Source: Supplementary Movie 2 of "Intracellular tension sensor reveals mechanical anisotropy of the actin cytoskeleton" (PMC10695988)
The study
The authors built a FRET tension sensor that binds and crosslinks actin filaments (actin-binding domain of Filamin-A, with EGFP and TagRFP joined by a spring-like linker). They express it in cultured human U2OS cells and compare its signal with the forces the cell exerts on its substrate.

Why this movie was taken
It tests the sensor against a drug that alters myosin activity. One sensor-expressing cell sits on a circular adhesive micropattern on a soft 2.8 kPa polyacrylamide gel containing fluorescent beads. Calyculin-A (10 nM), used as a myosin activator, is added at about 00:30. Left: FRET efficiency map, colour bar 0.1 (red) to 0.3 (blue); lower efficiency is read as more tension across the sensor; axes appear to be pixels. Right: traction stress from bead displacement, arrows for direction, colour for magnitude (blue low, yellow high; unit not printed). The clock runs 00:00 to 01:35, apparently hours:minutes, about 5 min per frame. Scale bar 10 µm.

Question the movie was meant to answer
Do FRET efficiency and traction change after Calyculin-A is added, when and where, and how do the two relate?

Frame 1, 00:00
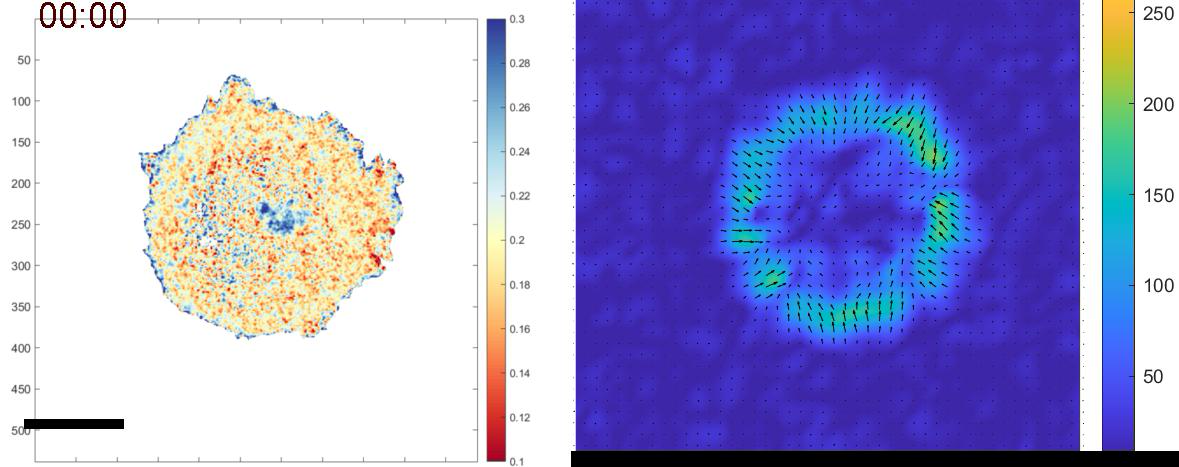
A single U2OS cell, spread to roughly 26 µm on its adhesive disc, is in its contractile resting state before Calyculin-A arrives. Myosin II filaments slide actin filaments against one another, and focal adhesions, known from other work to concentrate at the edge of cells on such discs, pass that pull to the gel. The traction map fits this: stress forms a peripheral ring, with arrows pointing inward and the strongest patches near 200, while beneath the cell centre opposing pulls largely balance and little stress reaches the gel.

The sensor reports a different quantity, the load across linkers crosslinking neighbouring actin filaments. Its efficiency is mostly about 0.17 to 0.21, so moderate tension appears spread through the cell rather than confined to the traction ring. A few low-efficiency spots lie on one flank, near strong traction, but pixel scatter makes that match tentative. The high-efficiency central patch may be a nuclear or perinuclear region with little loaded actin, and the high thin rim may partly reflect weak signal.

Calyculin-A inhibits the phosphatases PP1 and PP2A, which should keep myosin light chain phosphorylated. The experiment asks whether added motor activity raises crosslinker tension and traction together, and where.

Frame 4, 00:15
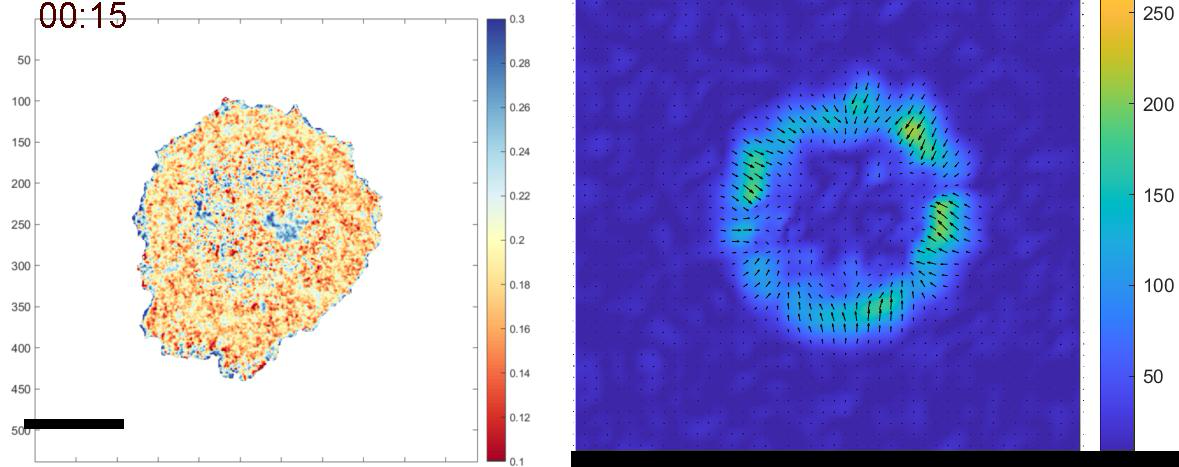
The cell is still at its pre-drug baseline, holding its overall contractile pattern while remodelling its edge. Traction remains a ring of inward pulls, but its strong points shift: one patch on the flank opposite the strongest pair fades within five minutes, a neighbouring stretch strengthens, and the strongest pair persists, edging slightly above 200. Individual adhesions and the actin bundles attached to them are probably gaining and losing load while the cell's total pull changes little.

The cell withdraws its early edge projections and by 00:15 extends a ragged lobe elsewhere. The traction ring does not follow it, as expected if the lobe reaches past the adhesive disc and grips the gel poorly.

The low-efficiency spots vanished with a retracted projection while strong traction stayed nearby, weakening the match I suggested earlier. Sensor efficiency elsewhere drifts perhaps slightly lower, hinting at more crosslinker tension, and the central high patch persists. Any Calyculin-A effect must exceed this spontaneous variation.

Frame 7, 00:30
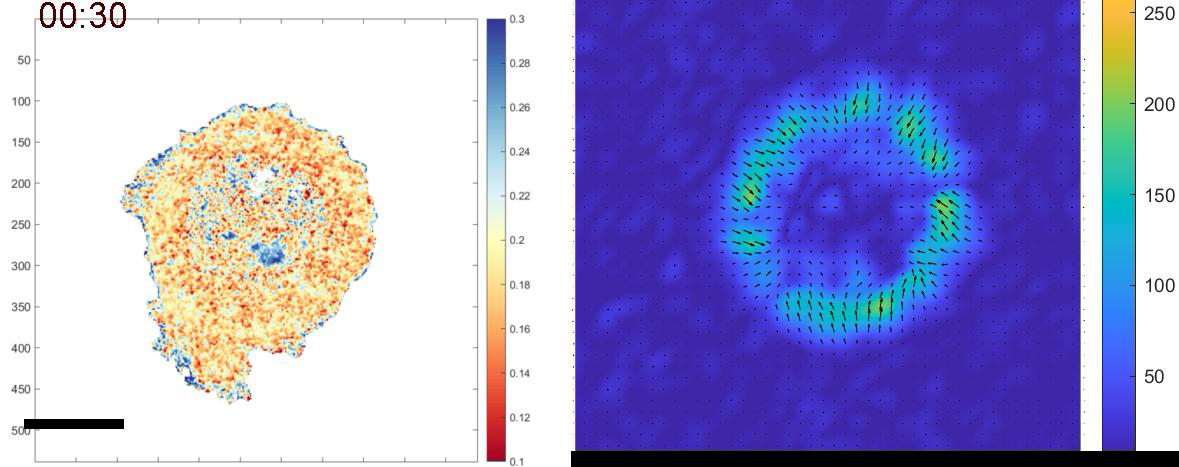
The cell reaches the time of Calyculin-A addition still in its fluctuating baseline, with no drug response evident yet. Its traction ring stays inward-directed and peaks near 200, but load keeps shifting between sites. On the flank opposite the strongest pair, a weak site strengthens by 00:20 and remains loaded, probably as an adhesion matures or its actin bundle engages.

The edge is livelier than the ring. One flank sends out a small projection at 00:20 and withdraws it by 00:25, the earlier lobe lengthens, and a new bulge appears on another side by 00:30. The lobe still carries no detectable traction of its own.

Inside, the high-efficiency patch moves about 3 µm toward the lobe, so cell contents shift while the anchorage ring stays put. A nearby gap without sensor values probably marks too little signal.

Sensor efficiency dips across much of the cell at 00:25, then largely recovers without a matching traction rise. This weakens the downward drift I suggested earlier and sets the fluctuation any drug effect must exceed.

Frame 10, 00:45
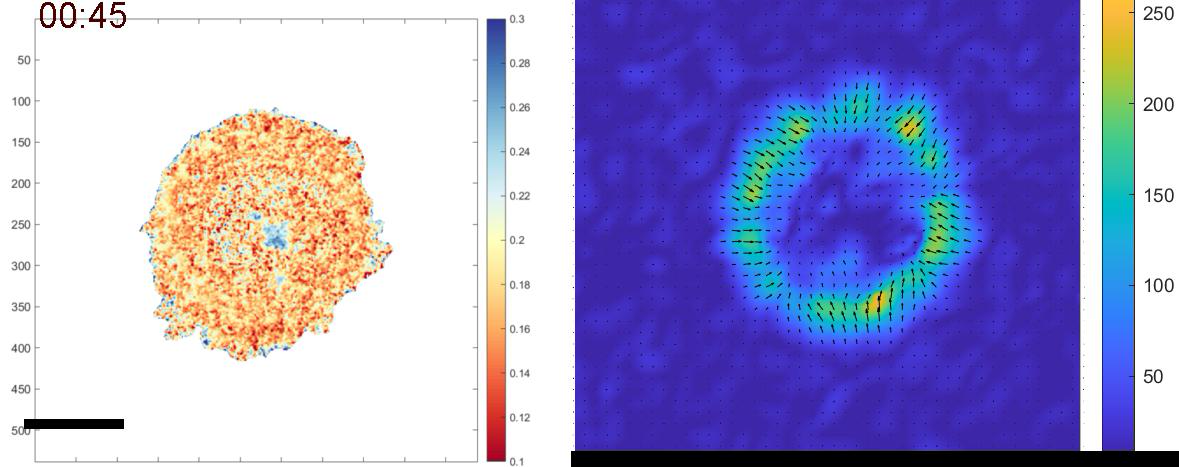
The cell now shows what is probably its first response to Calyculin-A: its actomyosin network contracts more strongly against the same anchorage ring. The long lobe and a neighbouring projection, still extended at 00:35, are both pulled in by 00:40, leaving a rounder cell with small ragged protrusions by 00:45. Higher cortical tension could retract poorly anchored edges this way, although this cell also withdrew projections before the drug.

Traction does not rise at once. Several sites weaken at 00:35 before the ring reloads, and by 00:45 two patches reach roughly 240, above the earlier peaks near 200. The pull stays inward and peripheral, suggesting that existing adhesions carry more load.

Sensor efficiency falls across much of the cell by 00:40 and stays below its 00:30 level, consistent with more crosslinker tension. The central patch also shrinks and lowers in efficiency. Because the 00:25 dip reversed, persistence will be the real test; the strongest traction patches still have no clear local counterpart in the sensor map.

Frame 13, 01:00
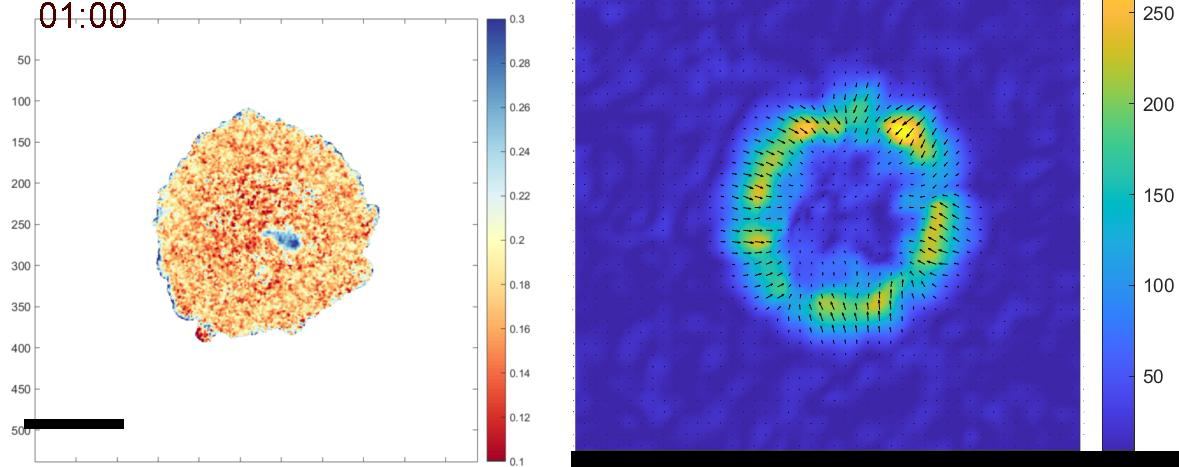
The cell sustains its stronger contraction, so the response to Calyculin-A now looks more convincing than a baseline fluctuation. One long flank reaches about 250 by 00:50 and a separate site beside it loads by 00:55, while the strongest patch climbs to nearly 300, beyond the last printed value on the scale. One site eases by 01:00 as the flank opposite the long one strengthens, but traction summed over the gel is now about 50% above its 00:30 level, so total pull has risen and not just been traded among adhesions. The ring also starts to draw inward, by about 5% of its radius. Sustained myosin light chain phosphorylation would explain this.

The cell becomes slightly more compact, and small rounded bulges appear and vanish at changing sites within five minutes. These are probably blebs, driven by cortical contraction and pressure. Their very low efficiency need not mean tension, since rapid movement or sparse signal could distort FRET there.

Averaged over the body, efficiency holds at 00:50, drops at 00:55 and partly recovers by 01:00. Its distribution changes more: the middle, until now not lower than the periphery, becomes the lowest region by 01:00 (about 0.16 against 0.17 near the margin), away from the traction ring. The central patch regains high efficiency, so its earlier decline was temporary.

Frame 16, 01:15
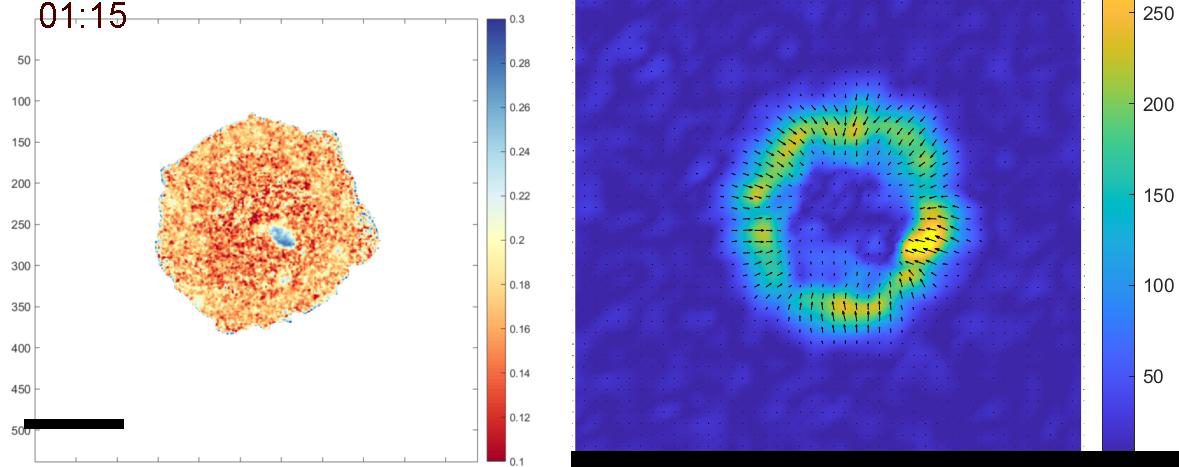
The cell keeps its contraction high about 45 minutes after Calyculin-A, but hands load from one anchorage site to another while the whole ring creeps inward. At 01:05 several patches strengthen together, to about 290, near the top of the map's range, and summed traction reaches its highest level, roughly 60% above 00:30. By 01:10 the pull is spread more evenly. By 01:15 the formerly strongest patch has eased to about 200, while the neighbouring flank, strengthening since 01:00, becomes the strongest site. The ring's radius is now about 10% smaller than at 00:30, so adhesions are probably sliding inward or outer ones yielding while neighbours take the load; slippage and reinforcement can't be told apart here.

The outline turns more angular, with a blunt projection beside the most loaded flank and the adjoining edge drawn inward, as if cortical tension pulls the margin between firmer anchors.

Sensor efficiency slips only slightly at 01:05, when summed traction peaks, and drops more clearly at 01:10, when traction has begun to ease. By 01:15 the margin recovers a little while the interior stays low. Low-efficiency rim spots at 01:10 are gone by 01:15 although nearby traction grows. Both readouts thus fit raised contractility overall, without matching site by site or minute by minute.

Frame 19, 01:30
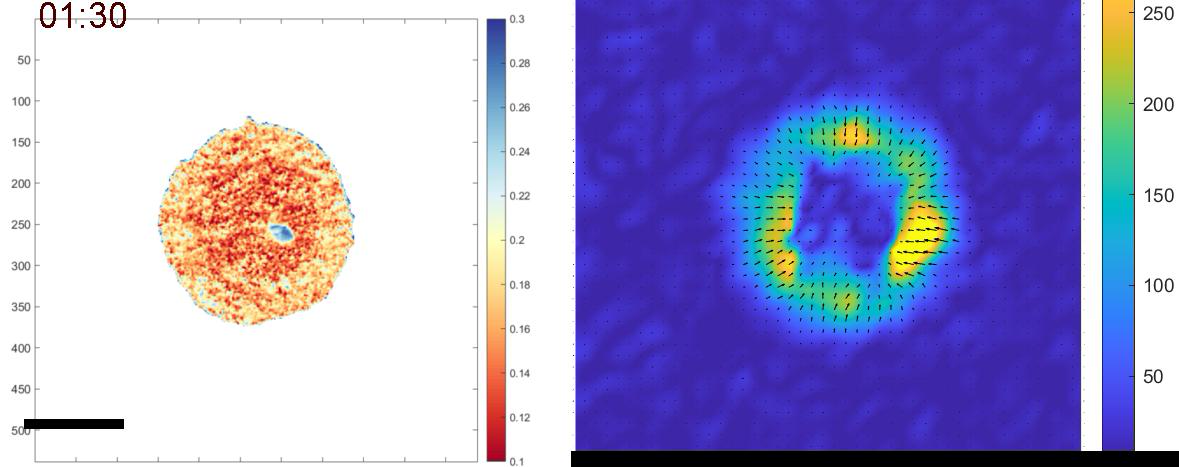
The cell now contracts as a whole, drawing in its margin and concentrating its pull on fewer anchorage sites. The blunt projection shortens by 01:20 and is gone by 01:25, and by 01:30 the cell is nearly circular, about 20 µm across. The traction ring shrinks faster than before, losing roughly another 10 to 15% of its radius, most clearly on the flank opposite the strongest site. Adhesions are probably sliding, or outer ones are releasing.

Load eases along the oblique flank and more gradually at one pole, while the other pole gains a focus near 270 at 01:20 and largely keeps it. The strongest patch broadens at the top of the scale or beyond, and the opposite flank reloads by 01:30, as force balance would favour. Most load now lies along one axis, so the cell becomes more dipole-like, with the polar focus as a third anchor. Summed traction does not rise over this interval, although clipping at the strongest site hides part of it: load is mainly being concentrated.

Sensor efficiency falls a little further in the centre but not across the whole cell, with oblique low-efficiency streaks by 01:30 that could be loaded actin bundles or motion between channels. The margin stays higher even beside the strongest traction. If low efficiency reports tension here, crosslinker tension is greatest in the interior network, while substrate stress peaks at the edge.

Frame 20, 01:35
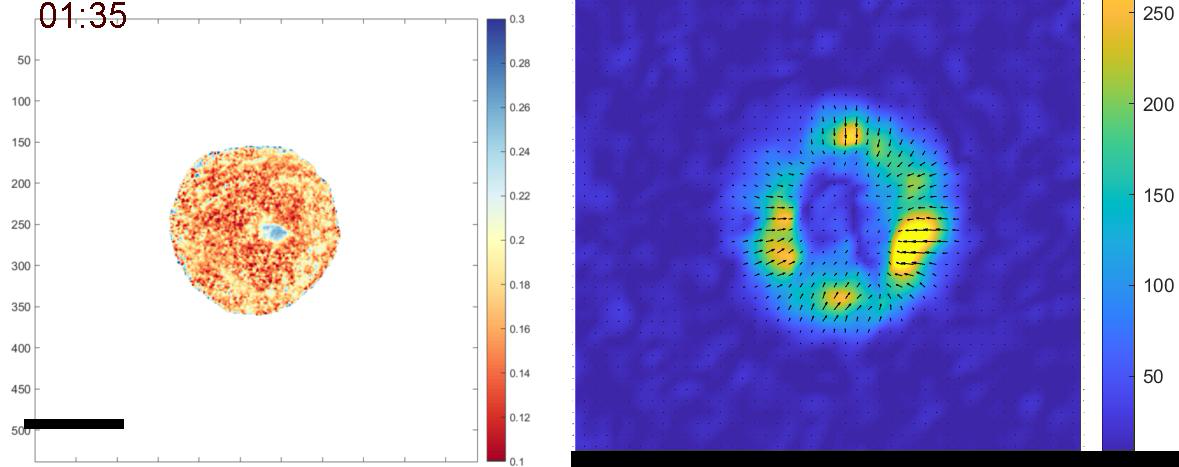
The cell is rounding up abruptly, its margin retreating faster than its main anchorage sites. In five minutes it shrinks from about 20 to 17 µm across, losing most ground at one pole. Yet the traction focus there narrows without clearly moving inward, while the adjoining oblique flank loses load. Probably weaker adhesions release while a few strong ones hold, perhaps through retraction fibres too thin or dim for the sensor map; limited alignment or resolution between the maps could also contribute.

Pull now sits in discrete foci: the strongest stays at or beyond the top of the scale, its opposite persists, and the other pole strengthens to about 240. Summed traction slips slightly but stays well above baseline, so local release has not become general detachment.

Sensor efficiency recovers slightly in the interior but stays below baseline, and the oblique streaks fade, weakening their reading as stable loaded bundles. Calyculin-A is thus followed by lower efficiency and stronger traction, in keeping with myosin activation, but the two diverge in place and in their short-term changes. An untreated cell filmed in the same study stays spread for an hour, without a comparable efficiency fall, which favours a drug effect. With one cell per condition, and cell shape changing, tension still cannot be isolated as the only cause.

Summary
This U2OS cell pulls on its gel through an actomyosin network held by peripheral anchorage sites, so traction forms an inward-directed ring while the sensor reports load on actin crosslinks throughout the body. From 00:00 to 00:30 the cell is in a fluctuating baseline: load moves among sites, peaks stay near 200, summed traction is flat, and edge lobes extend without traction of their own. After Calyculin-A, expected to keep myosin light chain phosphorylated, the long lobe is withdrawn by 00:40 and traction peaks reach about 240 by 00:45 and nearly 300, the top of the map's range, by 00:55. Summed traction climbs to about 60% above its 00:30 level at 01:05, then eases. Sensor efficiency falls throughout the body at first and deepest in the interior from about 01:00. The ring creeps inward from about 00:50; by 01:15 one flank dominates, and from 01:20 the cell draws in faster. By 01:35 it has shrunk from about 26 to 17 µm, and its ring has broken into a few strong foci. Contractility probably rose until weaker adhesions slid or released while stronger ones held.

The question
Largely yes, for this cell. After Calyculin-A, mean efficiency falls from about 0.19 to 0.165 while peak and summed traction rise, first clearly within 10 to 15 minutes. Over the whole movie lower efficiency goes with higher summed traction, as expected if myosin loads both crosslinks and adhesions. They do not match in place: late efficiency is lowest in the interior, traction peaks at the edge. Nor do they match step by step: changes over five minutes are essentially uncorrelated, and after 01:05 efficiency goes lower while traction eases. The study's untreated cell stays spread and, after a small early drift, keeps its efficiency near 0.21; its traction shows no sustained rise through 00:40 (its later maps repeat the first four). Its blebbistatin-treated cell shows the opposite response, higher efficiency and much lower traction, across a 30-minute gap. Both support a myosin effect, but one cell per condition cannot establish it. Cell area falls along with efficiency, so rounding, sensor crowding and acceptor bleaching could contribute.

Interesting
First, the traction ring resolves into discrete foci as the cell shrinks (01:15 to 01:35), while summed traction slowly falls. Strong adhesions may capture load shed by failing neighbours. I am confident of the pattern, less of the mechanism. Imaging paxillin or vinculin with traction, on an unclipped scale, would test it.

Second, a central patch keeps high efficiency throughout, though it moves, and shrinks from about 8 µm² at 00:30 to under 3 µm². It may be a region with little loaded actin, or where unbound sensor collects. It looks small for a whole nucleus, so its identity is uncertain. Nuclear and actin labels, plus a sensor that cannot bind actin, would help.

Third, the middle of the cell is not lower than the margin before the drug, yet becomes the lowest region by 01:00 and stays so while the loaded margin remains higher. Contractile interior meshwork may strain crosslinks more than aligned peripheral bundles, which carry load along filaments. This is a guess, because dim edges and a thickening centre could bias FRET. A tension-insensitive control sensor and intensity-matched analysis would test it.

